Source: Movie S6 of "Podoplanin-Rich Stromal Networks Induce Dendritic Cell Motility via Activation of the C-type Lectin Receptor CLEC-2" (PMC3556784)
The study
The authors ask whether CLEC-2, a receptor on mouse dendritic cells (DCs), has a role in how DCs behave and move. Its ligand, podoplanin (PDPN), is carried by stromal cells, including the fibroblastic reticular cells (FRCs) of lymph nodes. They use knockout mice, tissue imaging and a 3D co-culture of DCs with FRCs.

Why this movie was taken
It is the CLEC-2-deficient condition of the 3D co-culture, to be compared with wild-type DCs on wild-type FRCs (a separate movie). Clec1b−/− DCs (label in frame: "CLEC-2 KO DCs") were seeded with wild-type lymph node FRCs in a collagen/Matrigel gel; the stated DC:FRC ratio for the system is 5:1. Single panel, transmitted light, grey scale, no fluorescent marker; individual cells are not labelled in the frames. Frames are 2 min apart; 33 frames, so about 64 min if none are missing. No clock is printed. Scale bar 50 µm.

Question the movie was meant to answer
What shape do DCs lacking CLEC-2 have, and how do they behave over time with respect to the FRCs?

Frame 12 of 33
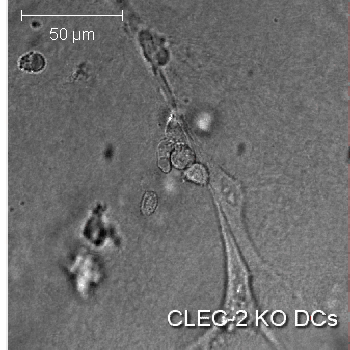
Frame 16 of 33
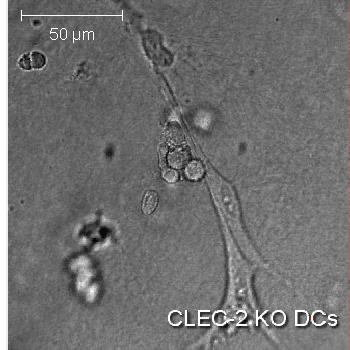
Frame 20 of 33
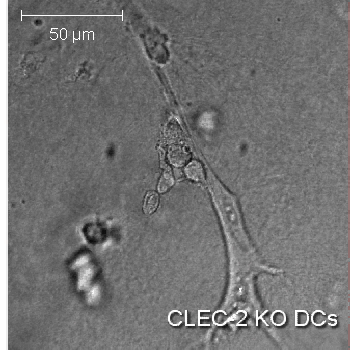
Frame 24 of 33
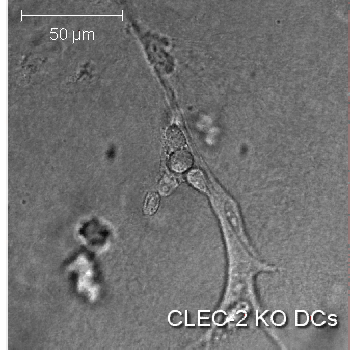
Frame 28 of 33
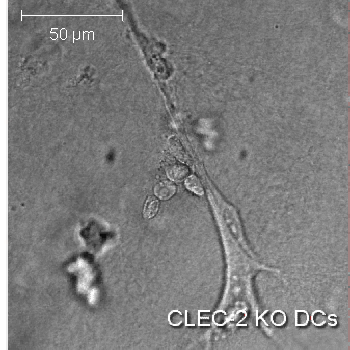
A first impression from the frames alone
Transient arms return repeatedly on one side of a stationary cell. Seen: arms at frames 11-13, 16-19, 21, 23, 26-29 and 31 often arise from the side facing the FRC strand; some are lost within one frame. The body moves little after about frame 15. Smaller points appear elsewhere, especially at frames 31-33. Inference: the cell may keep a memory of front position although each arm fails to gain traction, so polarity may be maintained while adhesion or rear contraction fails. This separates protrusion, polarity and traction, whereas the notes stressed only protrusion without travel. Cell identity, genotype dependence and true arm shape in defocus are unproven.

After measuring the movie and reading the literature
Stalled cell's arms point back where it was
One immune cell that shifted about 13 µm and then stopped kept putting out short arms, mostly back toward the place it had just left and also from a second spot on top, so the arms do not show that it remembers its front.

This rests on one unlabelled, defocused cell away from the fibroblast strand. The first reader proposed that it remembers its front but cannot pull itself forward. Front identity, adhesion, traction and contraction cannot be measured here, so that claim is untested; what can be measured speaks against it.

The arms are real. With drift removed, the body stays within 1.5 µm of its mean position in frames 15-33. Arms occur to the right in 14 of 23 frames and at a separate site on top in 8, with 0-1 frames in the gap. Rotating blocks of 4-6 frames rarely makes one angle so heavily used (p 0.001-0.004). But there are two sites, not one side, and the right-hand one is chiefly a single bout (10 of 11 frames, 11-21), followed by four isolated frames.

The missing fact is what the cell did before: it moved about 13 µm to the upper left and stopped. Arms lie within 20 degrees of the way back in 13 of 23 frames and of the way forward in 1 of 23. About 59% of arm pixels fall in the area the body vacated, against 30% when arms are rotated in blocks (p 0.0007-0.015). At frames 9-11 the arm is continuous with trailing material.

Evidence against my own reading must be weighed. If the whole record is one event, which for one cell is the strict view, p is 0.13-0.21. Only 3 of the last 12 frames have a rear arm, and frame 31 mostly misses the vacated area. The rear-bearing test fails at the loosest cutoff. The vacated area already fills half of the right-hand search sector. The strand lies on the same side, so attraction to it cannot be separated. A single arm swinging through focus is possible: frame 26 shows a tip without a stalk, and although debris does not follow arm area, one bright blob does (r = -0.63).

No link to CLEC-2 loss can be drawn. One off-strand cell in S4 keeps a process at one angle in 23 of 28 frames; one wild-type cell in S7 points several ways.

The paper reports short-lived pseudopods, rounded knockout cells and poor travel off the strand; Fig 6E shows this field but does not track this cell, and Fig S4 has no arm data. Recurring pseudopod sites and attraction to visited ground are known. The likeliest account is a stalled cell with a lingering tail and a second exploratory site.

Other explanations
1. Front memory without traction (first reader), about 7%. For: angular clustering. Against: 13 of 23 frames backward, 1 of 23 forward, and a second site. Caveat: a cell could have reversed its polarity on stopping; no marker tells.
2. One or two persistent processes moving through focus, about 25%. For: frame 26 shows a tip without a stalk; single-frame losses; defocused cell; the S4 process persists at one angle. Against stage focus: debris depth does not follow arm area (r = 0.06, 0.35), in-focus texture r = 0.24. For it: a bright defocused blob correlates at r = -0.63 and the lower cell at -0.35, possibly shared slow trends. Not excluded without z.
3. Attraction to the FRC strand, about 10%. The strand lies on the same broad side as the rear, so the two are confounded. Against: the top site; the body does not approach.
4. Chance from one slow bout, with halo and masking, about 8%. For: whole-record p 0.13-0.21. Against: isolated later arms at 23, 26 and 29 have bearings -29, -25 and -24 deg.

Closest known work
Nearest opened: PMC7465517 (passages), review: pseudopods recur at remembered positions, with two alternating sites and a polarity axis; mainly Dictyostelium, suggested for neutrophils. Same: recurring sites. Differs: sites in the front 30% of fast cells, seconds, not backward arms of a stopped cell.
PMC8257581 (passages): cells leave footprints that bias polarity toward visited ground. Same: bias to visited ground. Differs: 1D/2D patterns, whole-cell motion.
PMC7265309 (passages): DCs extend several exploratory arms and retract all but one. Same: cell type. Differs: migrating cells; no recurrence at one angle in what I read.
PMC3556784 (source, passages): short-lived pseudopods, immobility off the strand; no angles.
PMC2668753, PMC7877599 (search abstracts only): ordered pseudopods and their memory.
Left as new: only that, in 1 DC in 3D gel, arms overlap the just-vacated area more than rotated arms do.

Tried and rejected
Threshold segmentation merged the neighbour's halo with the body. A detector without local background flagged static upper-left shade, had 30/115 blank hits and gave no rear bias (p 0.36-0.45); the loosest local-background cutoff also gave none for the bearing (p 0.12-0.4), while the overlap test held at all three cutoffs in blocks of 4-6 but not for whole-record rotation. Phase-correlation drift jumped late, so debris centroids were used. Stage focus as the cause: debris and texture do not support it, the bright blob (r = -0.63) leaves doubt. No WT/knockout comparison of arm angle was possible. Searches: checks.

